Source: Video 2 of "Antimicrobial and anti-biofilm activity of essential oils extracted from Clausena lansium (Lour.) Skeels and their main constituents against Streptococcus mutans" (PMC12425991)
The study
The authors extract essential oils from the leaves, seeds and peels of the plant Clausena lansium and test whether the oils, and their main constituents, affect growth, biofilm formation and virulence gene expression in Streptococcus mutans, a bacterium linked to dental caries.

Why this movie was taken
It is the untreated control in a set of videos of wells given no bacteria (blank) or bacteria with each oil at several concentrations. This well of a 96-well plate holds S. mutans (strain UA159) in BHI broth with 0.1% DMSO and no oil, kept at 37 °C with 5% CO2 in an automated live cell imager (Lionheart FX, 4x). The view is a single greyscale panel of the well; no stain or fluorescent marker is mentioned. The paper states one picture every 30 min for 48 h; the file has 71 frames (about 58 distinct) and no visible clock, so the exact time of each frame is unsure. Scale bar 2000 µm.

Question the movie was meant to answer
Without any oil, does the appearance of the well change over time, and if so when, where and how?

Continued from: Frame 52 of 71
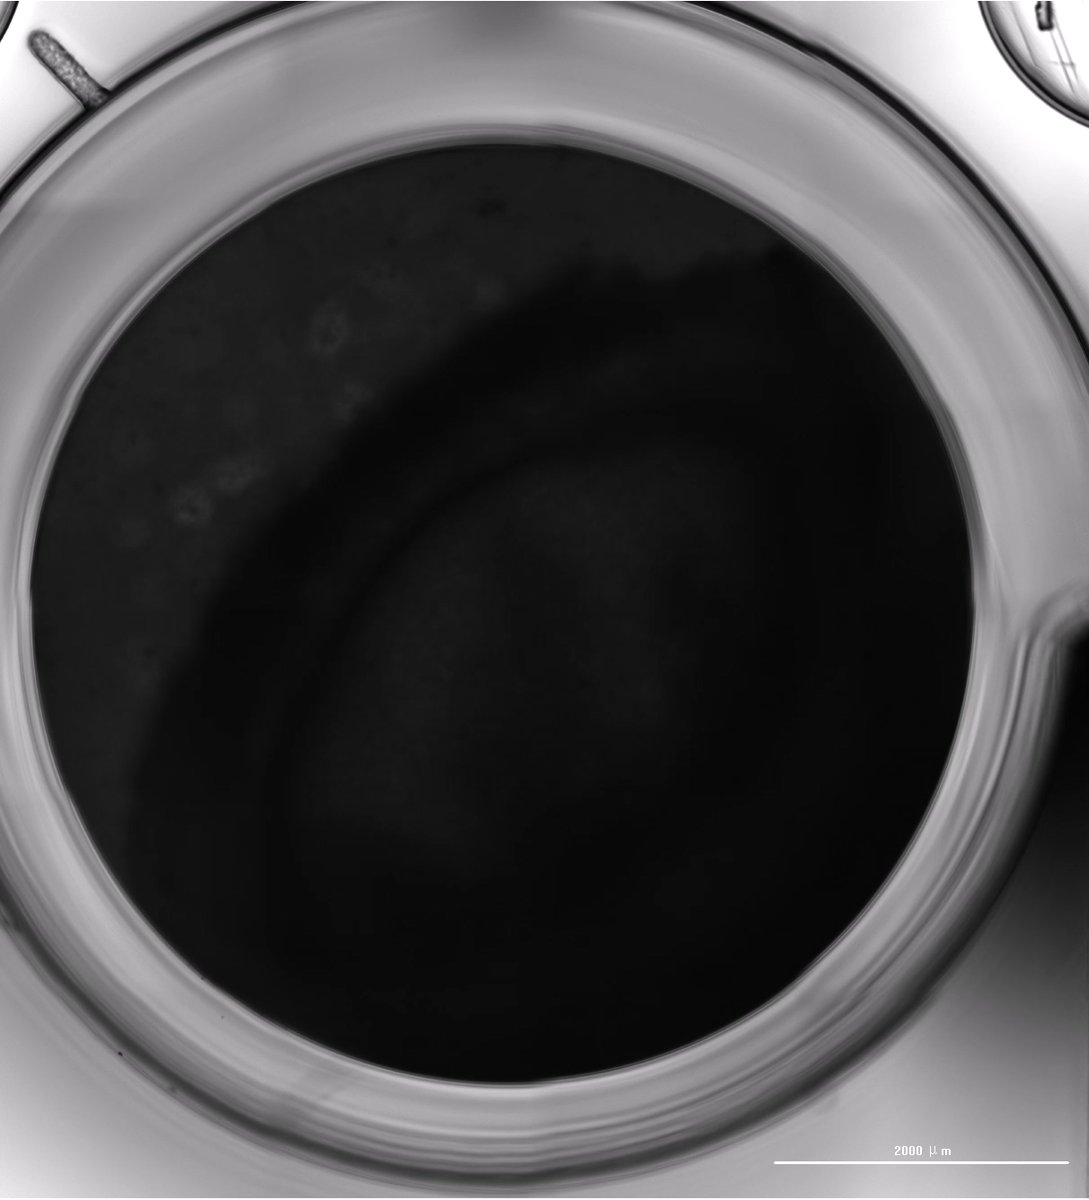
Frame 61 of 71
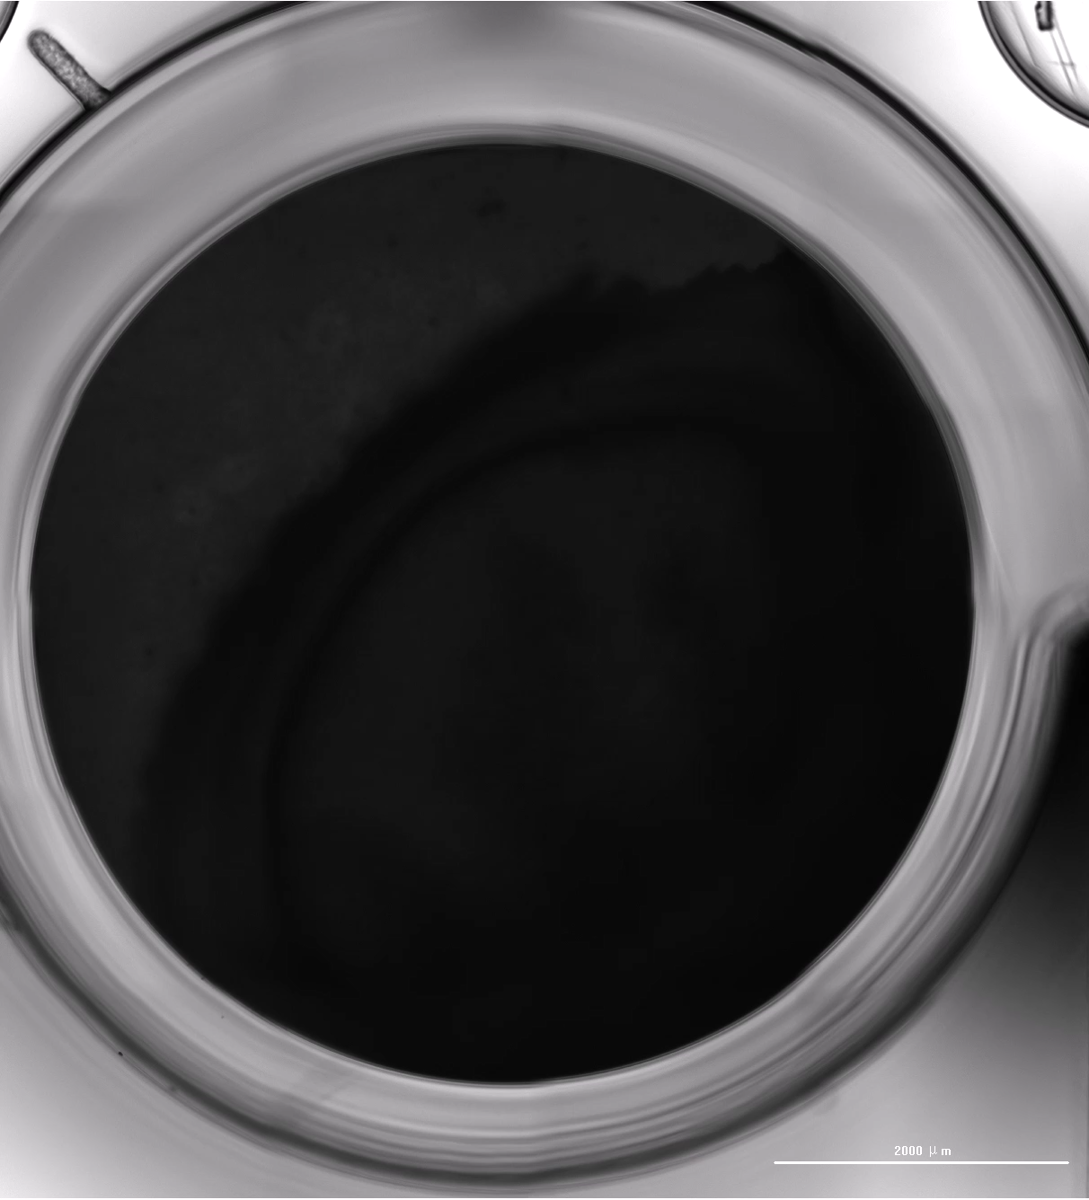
The loosened *S. mutans* layer seems to be settling into a new resting position rather than tearing further. Its dark mass keeps nearly the same outline for nine frames, creeping back by only about 0.1 mm along the margin, while its ragged edge slowly sharpens. I suggested the sheet was lifting or spreading; if so, that has stopped, and the edge may now be sinking back toward the focal plane. That it stays in one piece supports cells held together by entangled chains or matrix, though it cannot tell these apart.

Behind the edge, two dark curved bands with a paler strip between them become clearer, while the glow inside them dims and evens out. The bands could be folds or a rolled, thicker margin, compacting as the sheet relaxes.

On the uncovered side, the rings fade without moving, probably because loose cells resettle over them or the residue disperses. This area does not darken back to its earlier level, so any regrowth there is too slight to see, as expected for a spent, acidified culture.

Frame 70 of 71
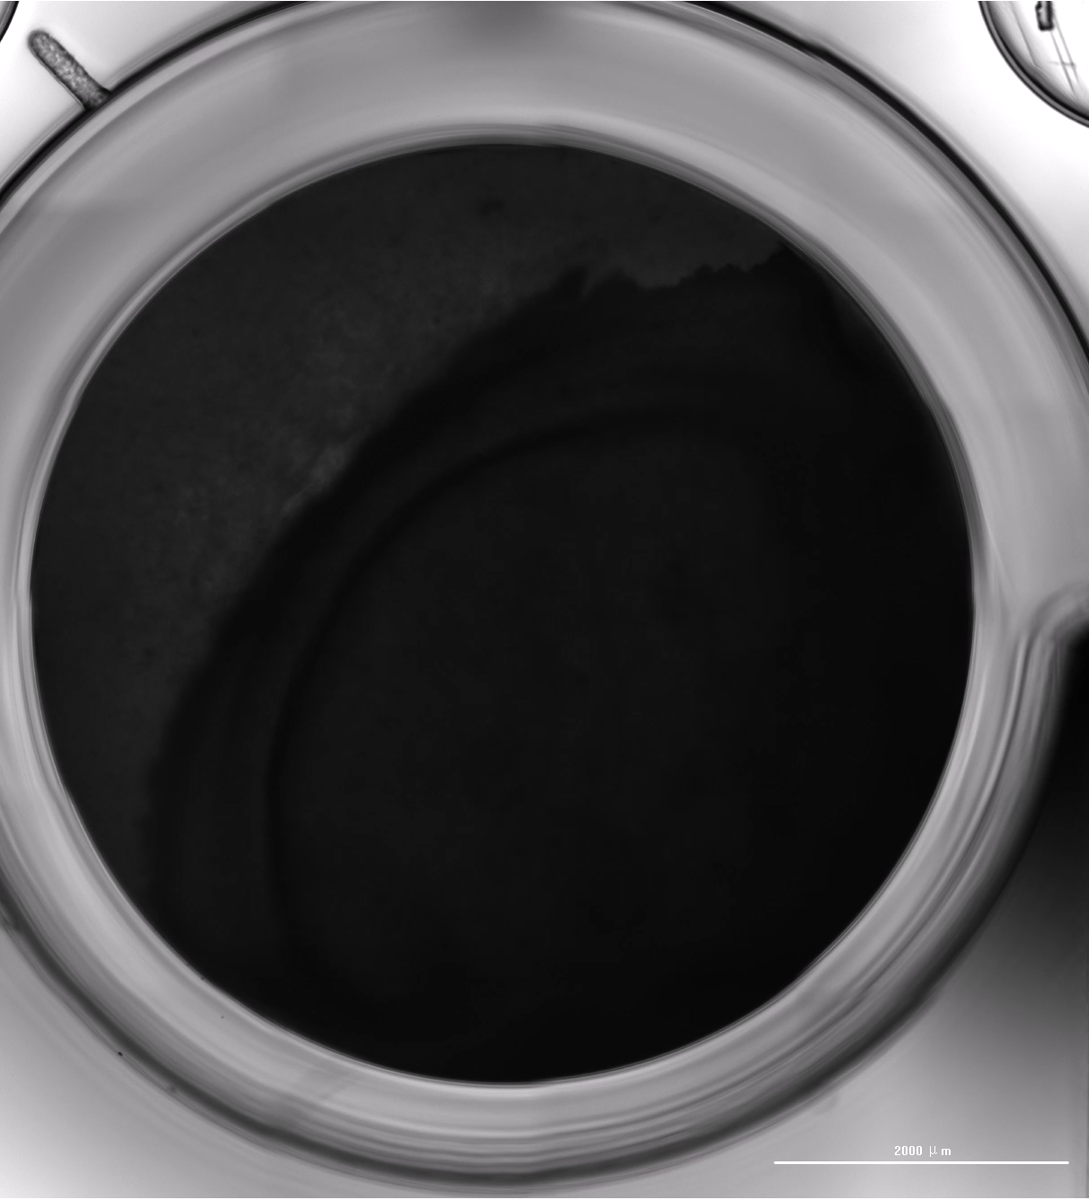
The detached *S. mutans* layer stays in one piece and at rest to the end of this interval, so cohesion between its cells has outlasted the slide. Its outline barely moves, creeping back by at most a further 0.1 mm, while the ragged margin and the inner curved bands keep sharpening. This supports the idea of a sheet sinking back toward the focal plane or compacting, though clearing of the surrounding broth would sharpen them too.

On the uncovered side, the old rings fade out in the first half of the interval. If they mark residue on the floor, loose cells have buried it or it has dispersed. A fine grain then appears, and the whole uncovered area lightens by about a tenth, with a paler streak brightening beside the margin over the last few frames. Together these fit broth that is clearing as its cells settle into small clumps, with the streak marking a thinner strip where the sheet drew cells away.

Nothing here shows renewed growth, as expected for a spent, acidic culture, but cell viability cannot be judged.

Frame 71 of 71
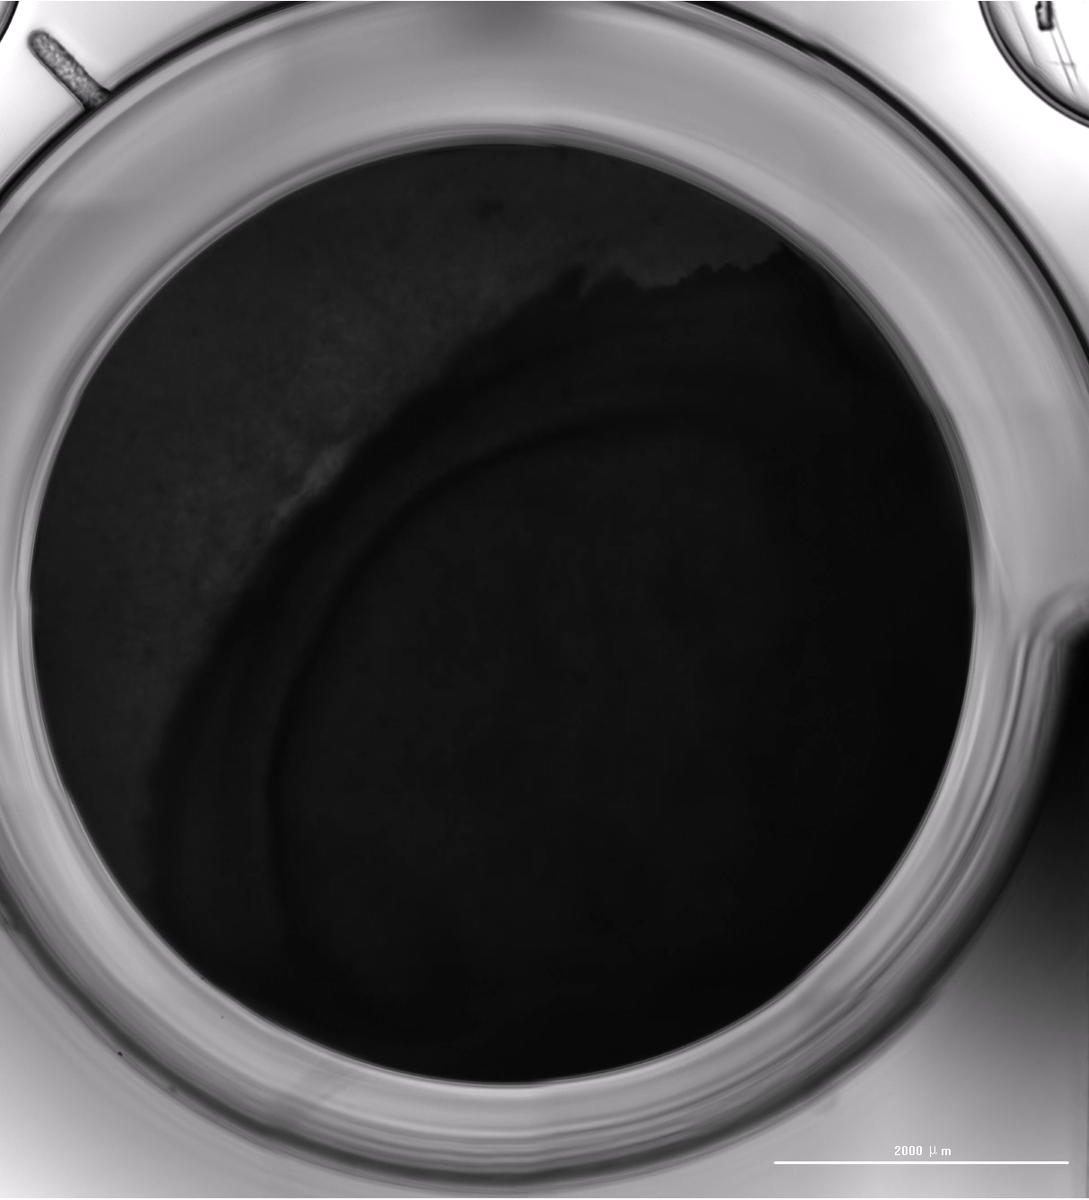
The *S. mutans* layer ends the movie at rest, with no visible growth, further tearing or dispersal in this last frame. Its ragged margin and inner bands keep their places, and the margin and the pale streak beside it look only slightly crisper. This continues the slow sharpening seen before, probably as the sheet compacts or settles, and the fine grain on the uncovered side is essentially unchanged.

Without oil, then, the well clouds rapidly early on, stays nearly black for many frames, and then abruptly lightens on one side as a cohesive mass shifts. Growth in suspension, settling and binding into a sheet would explain that order, and the blank well, which neither clouds nor patterns, ties the change to the bacteria. Whether the sheet had ever gripped the floor is open: it could have been settled cells bound mainly to each other. In other work, old *S. mutans* biofilms do shed material, and adhesins in the shed part have turned into amyloid, which binds poorly; this was found at 5 days but not at 1 day (PMC9431626), so it may be too late a process to act here. Staining after a wash would be needed to show adherent biofilm, and a viability test to show whether its cells survive.

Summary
*Streptococcus mutans* is a non-motile, chain-forming coccus that ferments sugar to lactic acid, so a closed well should pass from fast growth to an acidified, spent culture. Times are rough: frames are 30 to 40 min apart, and a few are duplicates. The well is clear at frame 1. Small spots appear at frame 3, multiply by frame 4, and mostly vanish at frame 5 (about 2 to 3 h) as the broth visibly dims. It loses much of its light by frames 7 to 8, probably through multiplying chains that slow convection sorts into passing patterns. A few dozen floor spots persist and nearly double in width by frame 13, when darkening is slowing. By frame 22 (about 10 to 14 h) the well is almost black with faint pale patches, consistent with a settled, uneven layer of cells. It changes little until frame 49 apart from a faint lightening of the centre, which fits stationary phase but cannot prove it. At frame 50 (about 24 to 34 h) one side lightens abruptly beside a ragged-edged dark mass, probably a cohesive sheet that slid. It shifts part of the way back at frame 52, then rests, its edge sharpening, until frame 71.

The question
Yes, the untreated well changes, and the movie answers this clearly for appearance but only partly for biology. The whole well goes from clear (frame 1) through hazy (frames 5 to 8) to almost black (frame 22), while the plastic outside stays constant. It stays dark to frame 49; at frame 50 about a third of it lightens, exposing a ragged margin that persists to frame 71. The blank well stays bright, with no haze, network or patches, so the change needs the bacteria and lid condensation is unlikely to explain it. This supports growth without oil, but the image saturates at both ends, white at the start and near black later, so neither growth rate nor final density can be read. Attached biofilm is not demonstrated, and exact hours are unsure.

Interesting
1. The dark mass shifts as one piece with a ragged edge (frames 50 to 71), piling up on the far side. Its cells may hold each other more strongly than what lies below, through tangled chains or matrix. Moderately sure of cohesion, unsure of its cause. Test with DNase, protease or glucanase, adhesin and glucosyltransferase mutants, and replicate wells to see whether the shift recurs.

2. Pale patches, some later ring-like, hold their places from about frame 16, and where the sheet slides off at frame 50 they lie in exactly the same spots. They therefore belong to something left behind, probably a patterned residue near the floor, and fade out by about frame 65. Moderate confidence in the position, low in the cause. Confocal imaging with a live/dead stain would show what they are.

3. A millimetre-scale network appears at frame 8 and is gone by frame 9. Convection driven by metabolism or sinking chains is the best guess, since non-swimming microbes can stir their medium this way (PMC12180493). Low confidence; tracer beads and frames every minute would show any flow.

4. Hundreds of early spots vanish for good at frame 5, while a few dozen stay and broaden from about 45 to 85 µm by frame 13. The first may be loose aggregates, the second attached microcolonies or particles collecting cells. Moderate confidence in the two fates, low in the identities. Imaging labelled cells at higher magnification would tell.

